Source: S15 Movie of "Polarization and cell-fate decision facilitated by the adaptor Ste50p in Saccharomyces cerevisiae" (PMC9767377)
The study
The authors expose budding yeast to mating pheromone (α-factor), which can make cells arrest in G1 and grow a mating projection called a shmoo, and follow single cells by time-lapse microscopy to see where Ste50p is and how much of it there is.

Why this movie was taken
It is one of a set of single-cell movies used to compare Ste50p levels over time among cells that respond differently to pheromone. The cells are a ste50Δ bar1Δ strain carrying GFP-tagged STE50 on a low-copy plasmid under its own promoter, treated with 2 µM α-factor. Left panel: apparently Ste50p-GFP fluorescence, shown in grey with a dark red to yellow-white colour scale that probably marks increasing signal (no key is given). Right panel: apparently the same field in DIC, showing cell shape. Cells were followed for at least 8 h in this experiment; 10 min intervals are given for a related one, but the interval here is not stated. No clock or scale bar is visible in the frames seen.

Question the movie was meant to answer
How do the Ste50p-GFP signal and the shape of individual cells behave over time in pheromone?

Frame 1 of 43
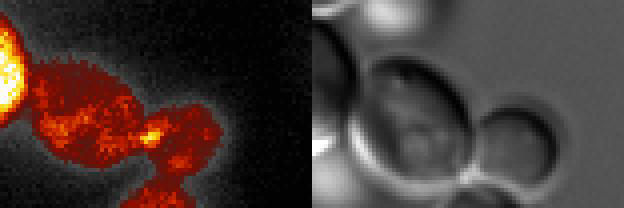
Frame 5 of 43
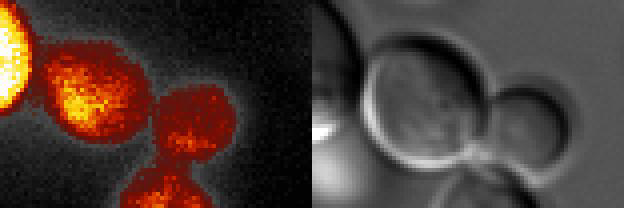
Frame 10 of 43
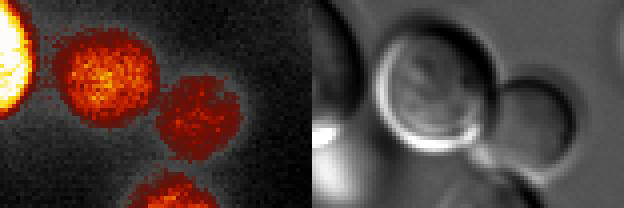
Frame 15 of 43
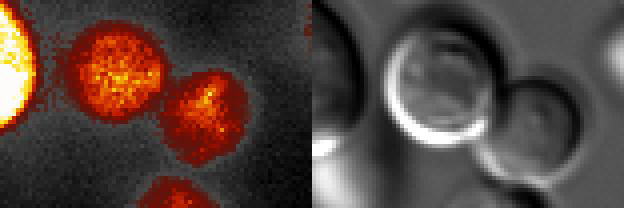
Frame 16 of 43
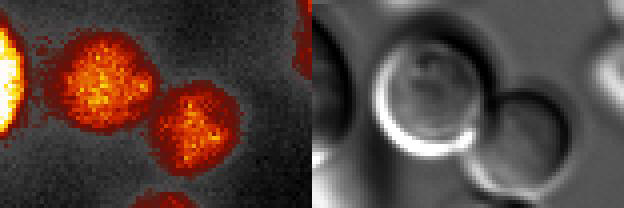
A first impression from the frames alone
Probable sisters start Ste50p accumulation apart, converge on one shared surge, then part again. Frames show the larger cell brightening from about frame 3 and the smaller one only from about frames 13-15. Both then rise steeply over about frames 17-22 and peak together, and after frame 37 the larger goes dim while the smaller keeps a pool. The bright neighbour fades during the second half of the shared rise, so lamp output is an unlikely cause. Inference: something common to the pair, such as time in pheromone, may reset two cells that began in different states (for example mother and daughter with different G1 histories or plasmid copy number). The later split would then come from cell-specific turnover or plasmid loss. A shared focus change remains possible because the cells touch.

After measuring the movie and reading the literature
Paired yeast cells brighten together; synchrony unproven
In one touching pair of yeast cells in pheromone, probably mother and daughter, the small cell brightens about 1.3 to 1.5-fold and the larger one only re-brightens to near its earlier level at about the same time; synchrony beyond chance is not shown, and focus may explain the later split.

The tests this claim most needs either failed or cannot be run. Synchrony between the two touching cells is not above chance in this movie: their smoothed traces correlate at 0.49, yet 31% of circular shifts do at least as well. Sisters cannot be compared with unrelated neighbours, and there is no reference colour, z-stack or no-pheromone control.

What is seen, in one pair? The larger cell brightens at frame 3. The smaller, probably its daughter (inference from the neck-like contact), stays flat until frames 13-14 while it grows, then rises. Its peak at frames 21-25 holds in 32 of 32 ways of measuring, at 1.31-1.49 times baseline once the colour scale is calibrated. The two maxima lie within two frames in 28 of 32 ways. But the larger cell's late maximum is only 0.97-1.05 times its own earlier one after calibration and background correction, and in 3 of 12 such variants the earlier one wins. 'Steep shared surge' is therefore too strong: the smaller cell rises, and the larger recovers from a dip. The published colour bar spends about 42% of its range on grey, so modest changes look dramatic.

The later parting is real in display intensity but its cause is open. From frame 16 the larger cell dims as its DIC rim grows (r=-0.82), and the smaller cell's signal tracks its own rim (r=0.72), although frame-to-frame changes do not. With single-plane inclined-sheet imaging, focus is a serious rival at about 40%. Lamp or gain change is less likely, since background and noise do not fall with the pair; the bright left neighbour is clipped until about frame 22 and is no control during the rise.

Elsewhere, 1 of 5 movies loosely repeats it: S20, a shmooing pair. S21 rises together in my trace, but the paper plots its daughter nearly flat, so I do not count it. None of the three other no-shmoo movies opened repeats it.

The source paper files this movie as no significant increase. It plots, for 14 mothers and 14 daughters that shmoo, a nearly identical initial rise followed by longer-lasting daughter signal. Most likely (about 50%) this pair is a weak version of that known pattern, distorted by focus. A reset, cell-specific turnover and plasmid loss are untested. All that may be new is a small pulse without shmooing, in one pair, at about 6%.

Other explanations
1. Change of focus or height in the inclined single-plane sheet (about 40%; most likely for the larger cell's late dimming). For: HILO imaging; rim correlations -0.82 and 0.72; larger cell rounds up at frames 5-10; field shift at frame 15 to 16. Against: rim grows monotonically while signal rises and falls; frame-to-frame changes uncorrelated with rim; smaller cell starts at frame 13-14, before the shift. Two monotonic trends can correlate without cause.
2. Lamp, gain or display scaling (about 7%). For: background rises to frame 22, and the left neighbour is clipped so cannot serve as control. Against: background stays high while the pair falls, and noise has no matching hump.
3. Scatter between touching cells as main cause (about 2%). Against: the left and bottom neighbours do not rise with the pair.
4. Plasmid loss as cause of the split (about 1%): not testable; plasmid is HIS3-selected CEN and no division is seen after the peak.

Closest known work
Nearest: PMC9767377 (source, opened). Same: assay, protein, common rise then mother/daughter parting. Differs: its averaged pairs shmoo and daughters peak later; here no shmoo and maxima nearly coincide in 1 pair. Left as new: only that possible pulse in a no-shmoo pair.
PMC5916086 (opened by passages): pheromone promoters are co-induced within one cell, with variation set by cell-cycle stage and expression capacity; the passages matched no STE50 or sister-pair result.
PMC12040454 (opened by passages): 91% of response variation is stable between cells, consistent with unlike levels; different reporter, no sister analysis in the passages read.
PMC2756959 and PMC9917509 (abstract openings only): longer daughter G1; mother/daughter difference in pheromone refractoriness. Leads only.

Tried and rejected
- My first report called the observation confirmed; analysis variants showed that the larger cell's late peak is not robustly above its early level, so downgraded.
- Per-frame rescaling and repeated frames: not supported.
- Left neighbour as lamp control: clipped until about frame 22. It fades mainly after the shared rise, contrary to the first reader.
- Automatic tracking in S19-S21 lost daughters; replaced by hand-placed discs. S19 daughter is highest at the first measured frame; S20 mother is highest at its start (frame 5). S13 cells all reach their maxima at the end; S14 maxima are at frames 1, 27 and 15.
- S20 and S21 mother/daughter frame-to-frame changes are uncorrelated (r=0.06, -0.21).
- Sister versus unrelated-pair synchrony with and without pheromone, z-stack and reference-colour tests cannot be run on these files.

